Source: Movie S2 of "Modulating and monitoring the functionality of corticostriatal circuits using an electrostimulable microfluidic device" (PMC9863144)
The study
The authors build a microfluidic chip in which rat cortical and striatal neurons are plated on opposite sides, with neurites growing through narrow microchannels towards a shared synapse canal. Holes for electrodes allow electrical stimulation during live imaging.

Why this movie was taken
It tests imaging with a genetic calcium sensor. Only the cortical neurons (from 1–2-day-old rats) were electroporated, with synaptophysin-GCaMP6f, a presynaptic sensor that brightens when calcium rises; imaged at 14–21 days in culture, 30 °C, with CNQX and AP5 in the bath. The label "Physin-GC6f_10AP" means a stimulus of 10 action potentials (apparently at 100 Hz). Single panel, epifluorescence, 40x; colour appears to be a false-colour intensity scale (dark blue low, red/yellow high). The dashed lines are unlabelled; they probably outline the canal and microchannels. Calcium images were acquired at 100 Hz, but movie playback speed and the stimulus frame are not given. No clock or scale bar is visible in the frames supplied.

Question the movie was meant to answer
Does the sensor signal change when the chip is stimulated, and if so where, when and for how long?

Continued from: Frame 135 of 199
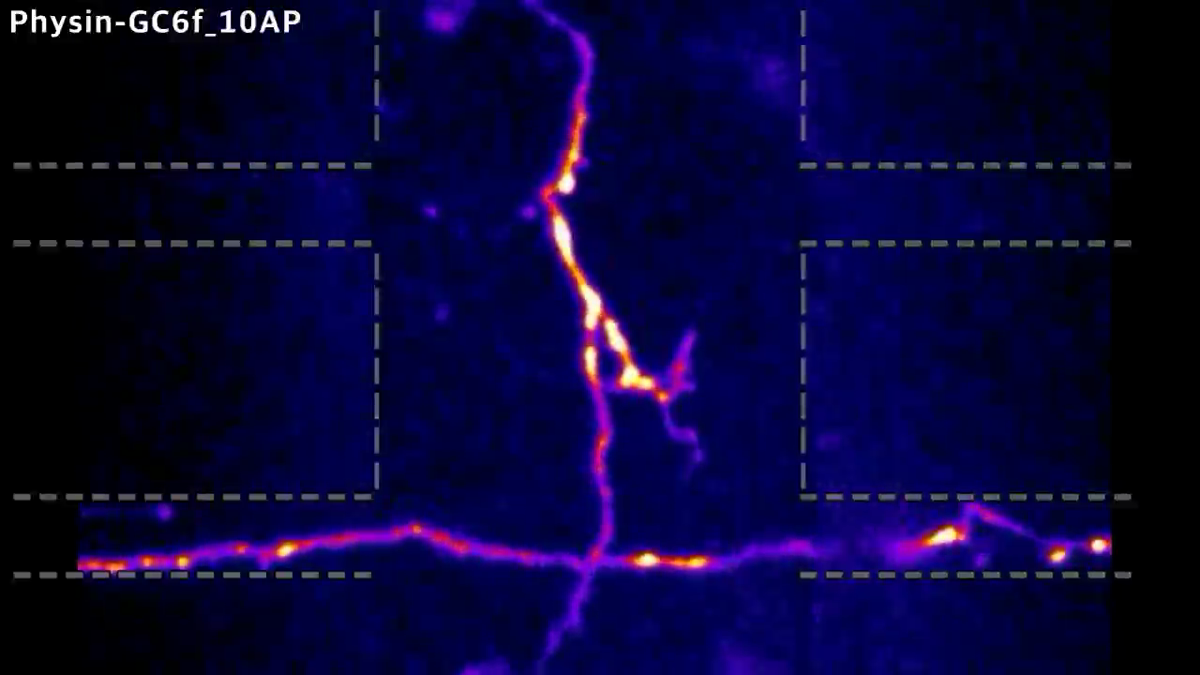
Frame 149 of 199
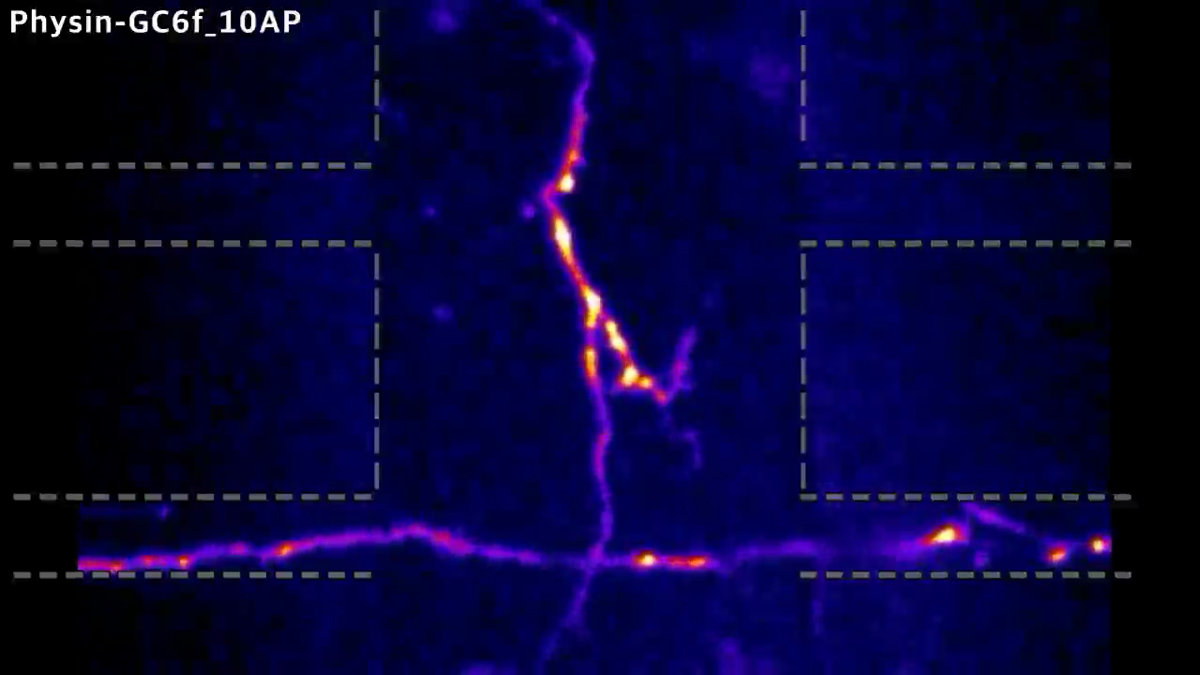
Calcium continues to clear from both cortical axons, and no second rise interrupts the decline. The bright boutons around the branch point and along the side branch now visibly dim, their saturated areas shrinking into separate beads. This supports the earlier caution that their apparent slowness came from the display ceiling. The crossing process's beads and shaft fade too, including within the microchannels, and the thin neurite in the left microchannel loses roughly a third to a half of its remaining signal, as expected if it had responded.

The side branch's lower twig is almost lost while larger boutons stay bright. That need not mean faster clearance, because the twig carries little sensor and falls below detection sooner. The smooth, shared decay suggests that spiking has stopped and that pumps and exchangers are restoring resting calcium, with no sign of rebound activity under AMPA/NMDA block.

At 10 ms per frame, the decline has lasted about 300 ms, plausible for GCaMP6f after a short train. Many boutons remain above rest, so recovery is incomplete.

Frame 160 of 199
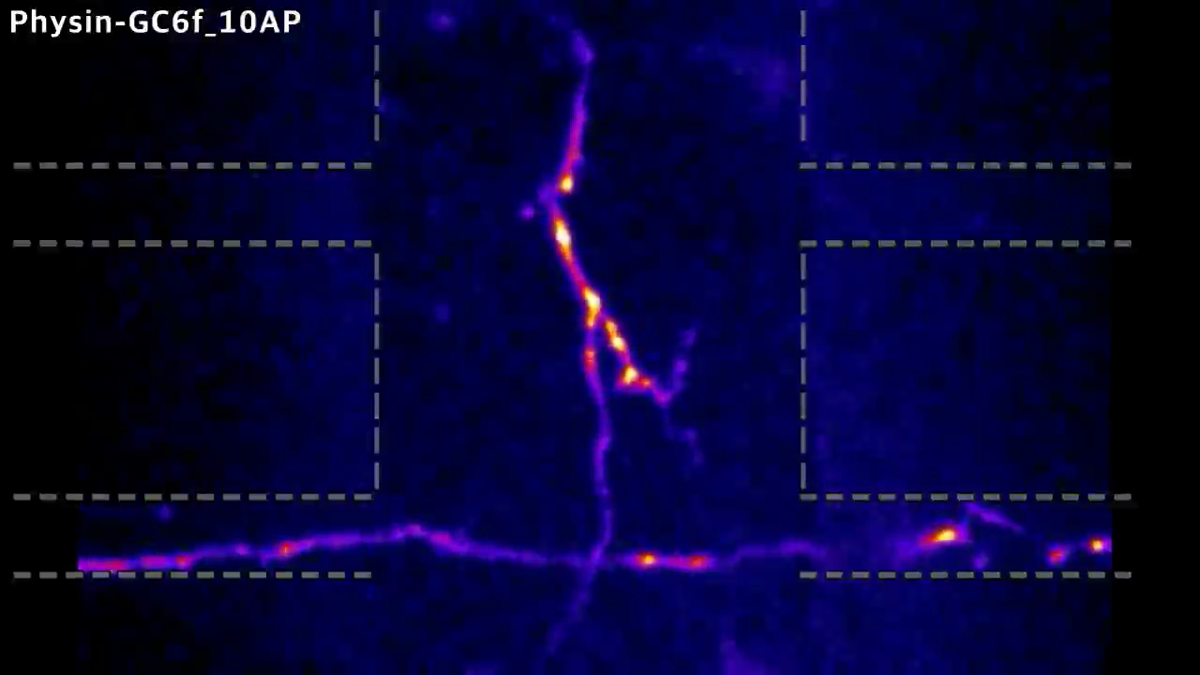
Calcium clearance continues in both cortical axons, with no new rise to suggest further spiking. The canal axon's bouton just below the branch point dims most clearly, losing about two-fifths of its remaining excess. The side branch's boutons and the upper shaft fade together, and the crossing process's beads lose a similar share, roughly 15 to 30 per cent. Bleaching is unlikely to explain this, because the same boutons held steady for about 100 frames before the stimulus.

The branch-point bouton stays much brighter than its neighbour below. Faster calcium removal in the lower bouton could produce that difference, but so could more sensor at the branch point, where the signal is still near the display ceiling. The movie cannot separate these.

The small bouton beside the canal axon does not fall while the dim bead farther out nearly disappears. The small bouton therefore probably does not belong to the responding thin axon beside it, though its flatness also argues against a general lamp or focus change. Larger boutons still look above rest, so recovery remains incomplete.

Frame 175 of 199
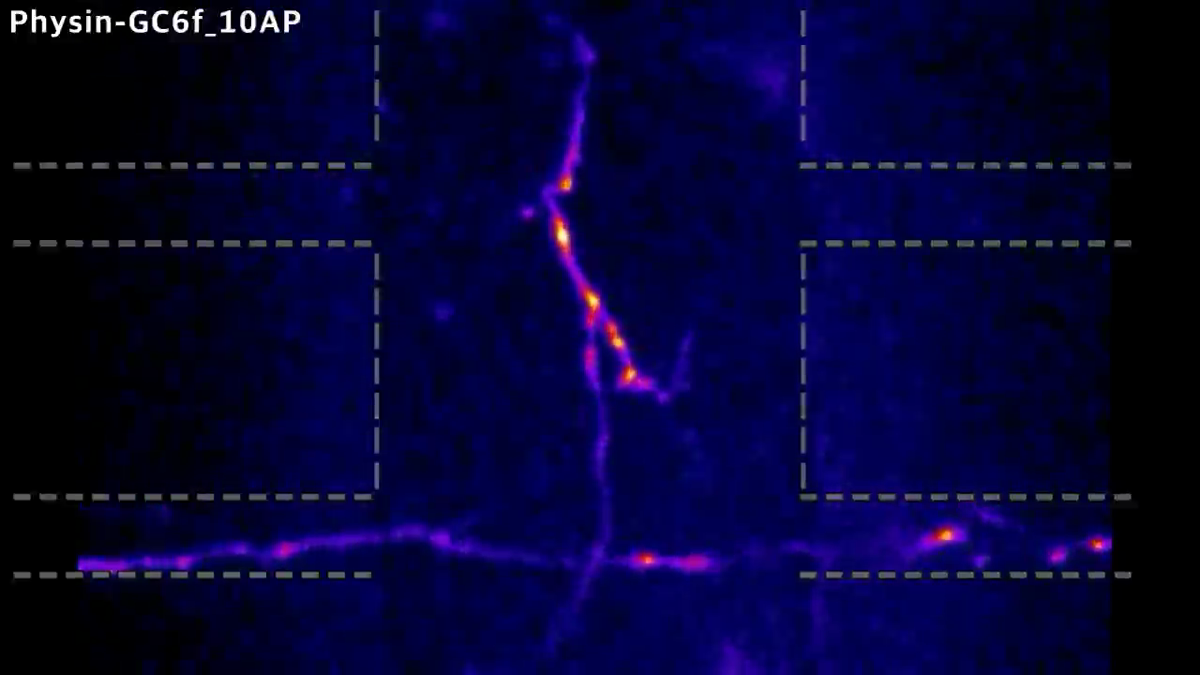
Calcium keeps falling in both cortical axons, gradually and without a new rise. The branch-point bouton and those along the side branch have now dropped off the display ceiling, and the bouton at the canal axon's upper bend dims too. The branch-point bouton is therefore also recovering, so its earlier apparent persistence is at least partly explained by high sensor content and saturation. Only the bouton just above the branch still has a core near the ceiling, so its decay cannot yet be judged.

The crossing process dims at its beads in the canal and both microchannels, and its thin stretch near the right microchannel almost fades into background, as does the side branch's lower twig. Two separate axons recovering over a similar period fits an ordinary end to calcium entry, followed by clearance and slow GCaMP6f unbinding. At 10 ms per frame the decline has lasted nearly 600 ms. The small bouton beside the canal axon stays flat, so the fading is not a general loss of light.

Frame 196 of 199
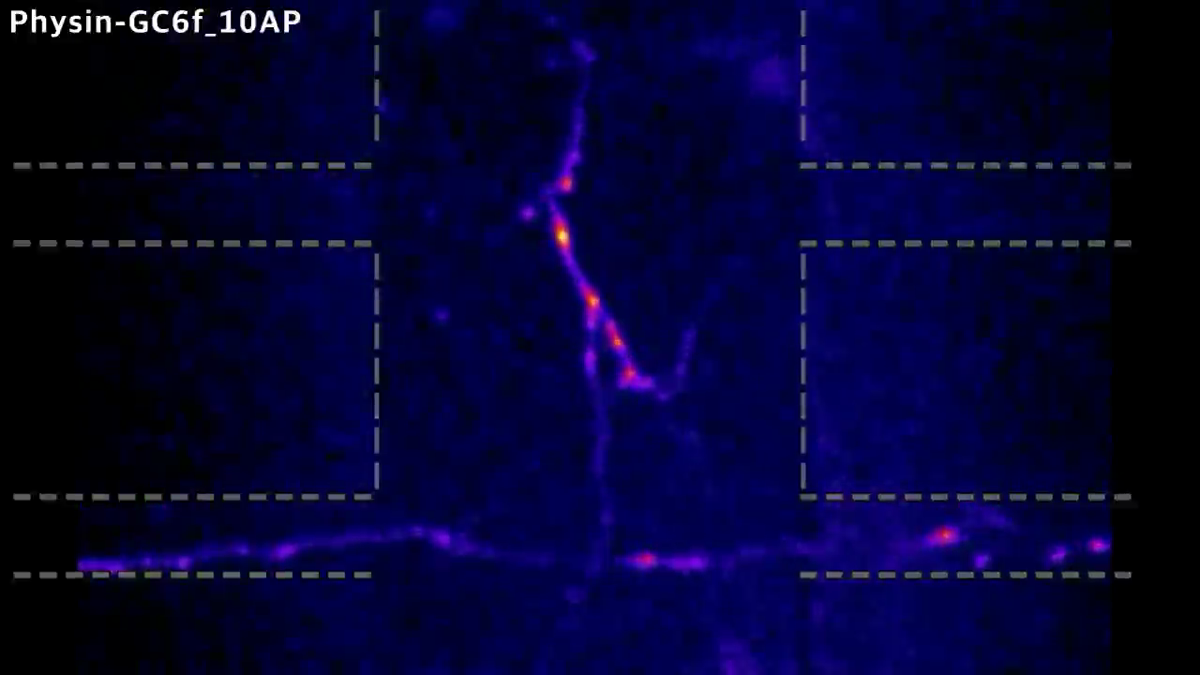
Both cortical axons keep clearing calcium, slowly and without a second rise. The bouton just above the branch now drops off the display ceiling, so its decay can finally be seen: it falls along with the branch-point bouton, the side branch's beads and the bouton at the upper bend. Its earlier persistence therefore need not mean slow clearance; high sensor content and saturation probably account for much of it. The crossing process's beads dim too, while the canal axon's faint stretch beyond the crossing and the side branch's twigs already sit at about their resting level and only flicker. The small bouton beside the axon stays flat.

The fall per frame looks gentler than soon after the peak, as expected when pumps and exchangers work on a shrinking calcium excess. The larger boutons have still not reached rest; many remain clearly brighter than before the stimulus. The beads keep their places throughout, so the train changed calcium without visibly redistributing vesicle clusters. At 10 ms per frame, the response has lasted roughly 0.95 s, shared along both axons.

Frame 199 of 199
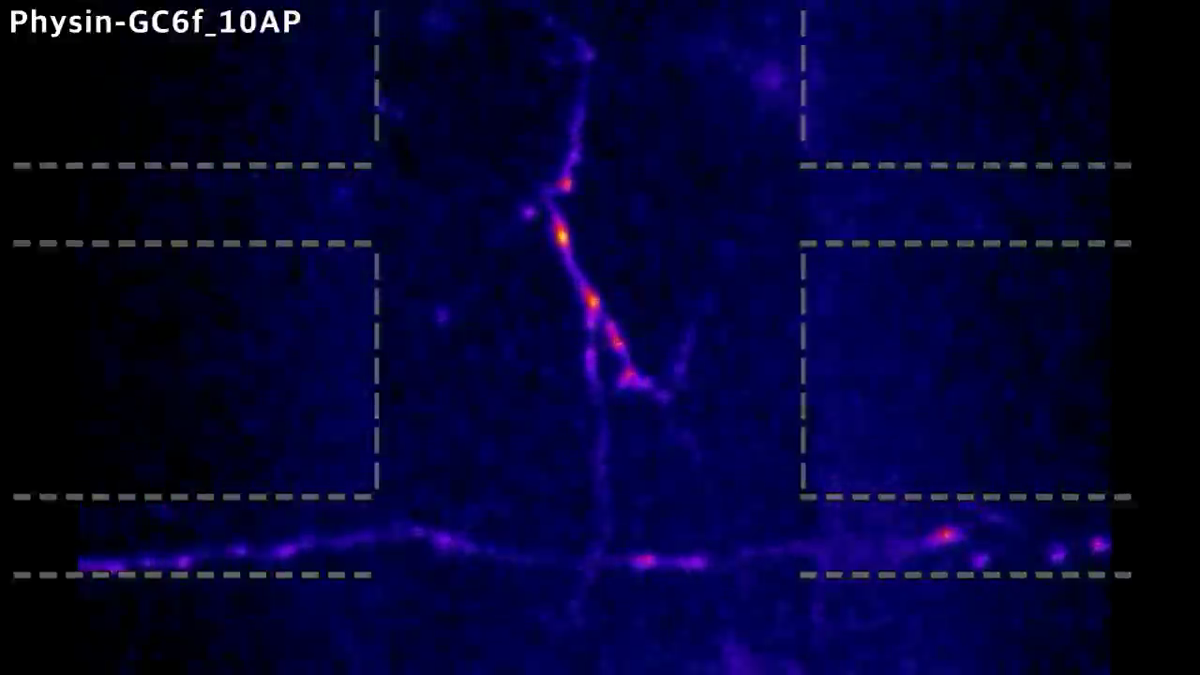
The cortical axons show no clear further change over these last frames. The bouton just above the branch looks slightly dimmer at the end, but any remaining calcium clearance is now hard to separate from flicker over so short a stretch. The canal axon's faint stretch beyond the crossing flickers in and out without its boutons brightening, as it did before the stimulus, so it has returned to its dim resting state.

Overall, one stimulus raised presynaptic calcium along both main axons, including the side branch and microchannel stretches, within one or two frames of the mark appearing. The signal peaked near frame 116 and then declined through most of the remaining movie, fitting directly evoked spikes followed by calcium removal and GCaMP6f unbinding. Recovery is uneven: thin shafts and twigs are back at rest, while the larger boutons are still clearly above it. The movie shows presynaptic calcium entry, but not glutamate release or a striatal response, which this sensor cannot report.

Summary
Cortical axons carry synaptophysin-GCaMP6f mainly in vesicle-rich boutons, so the signal reports presynaptic calcium. Through frame 100, the canal axon, its side branch and the crossing process held a steady resting level. The probable stimulus mark appeared at frame 101. Canal-axon boutons began rising in that frame, the crossing process's beads in the next, and both climbed sharply from frame 103, into both microchannels. Spikes probably invaded each axon and opened voltage-gated calcium channels. With AMPA and NMDA receptors blocked, direct excitation is likeliest.

Unsaturated stretches peaked near frame 116 and were falling by frame 120. The mark lasted to frame 131, but it has the same 31-frame length in the companion movies, so it does not show the train's duration. In the companion ten-spike Fluo5F movie the dye rises for ten frames after the mark and then falls, which supports 10 ms per frame and a train ending near frame 110. On that scale the rise took about 0.15 s and the decline at least 0.8 s. The decline, without a second rise, fits pumps and exchangers removing calcium while GCaMP6f slowly releases it; in hippocampal boutons this sensor decays over about 0.28 s after a single spike (PMC6477507).

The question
Yes: the sensor signal rises with the stimulus mark, but the movie answers the question only partly. *Where:* frames 101–110 show the rise along the canal axon, its side branch and the crossing process, strongest at boutons, and in several weakly labelled processes; a few beads stay flat. *When:* it starts at frames 101–102, within a frame or so of the mark, and is unmistakable by frame 103. *How long:* thin shafts and twigs are back near rest by about frame 185, but the main boutons are still above rest at frame 199, so their total duration is unknown. Playback timing is supported but unconfirmed, and display saturation hides true peaks. One unreplicated trial, without an unstimulated or spike-blocked control, makes stimulation the likely rather than proven cause.

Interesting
1. Some beads do not respond. The small bouton beside the canal axon, and a bead below the bright right-microchannel bouton, are as bright at rest as responding boutons yet show no clear rise, although a row of dimmer beads next to the small bouton does respond. They could be unrecruited axons, calcium-channel-poor boutons or debris. Flatness: fairly sure; cause: unsure. Test: vary stimulus strength, add ionomycin, then stain for bassoon.

2. Recovery differs between thin axon and boutons. The lower shaft, twigs and stretch beyond the crossing end close to rest, decaying over roughly 18–24 frames, while most boutons decay over roughly 30–40 frames and end well above rest. Boutons could hold calcium longer, but they were fitted later in the decay because of saturation, and sensor content and the false-colour scale limit the comparison. Low to moderate confidence. Test: longer, unsaturated recordings normalised to each site's baseline, with mitochondrial labelling and uptake block.

3. The crossing process has responding boutons in both opposing microchannels. A cortical axon may pass through the canal toward the striatal side and form release sites on the way. Moderate confidence in continuity; synapses are unproven. Test: trace it to its soma, stain for postsynaptic markers and image glutamate release.

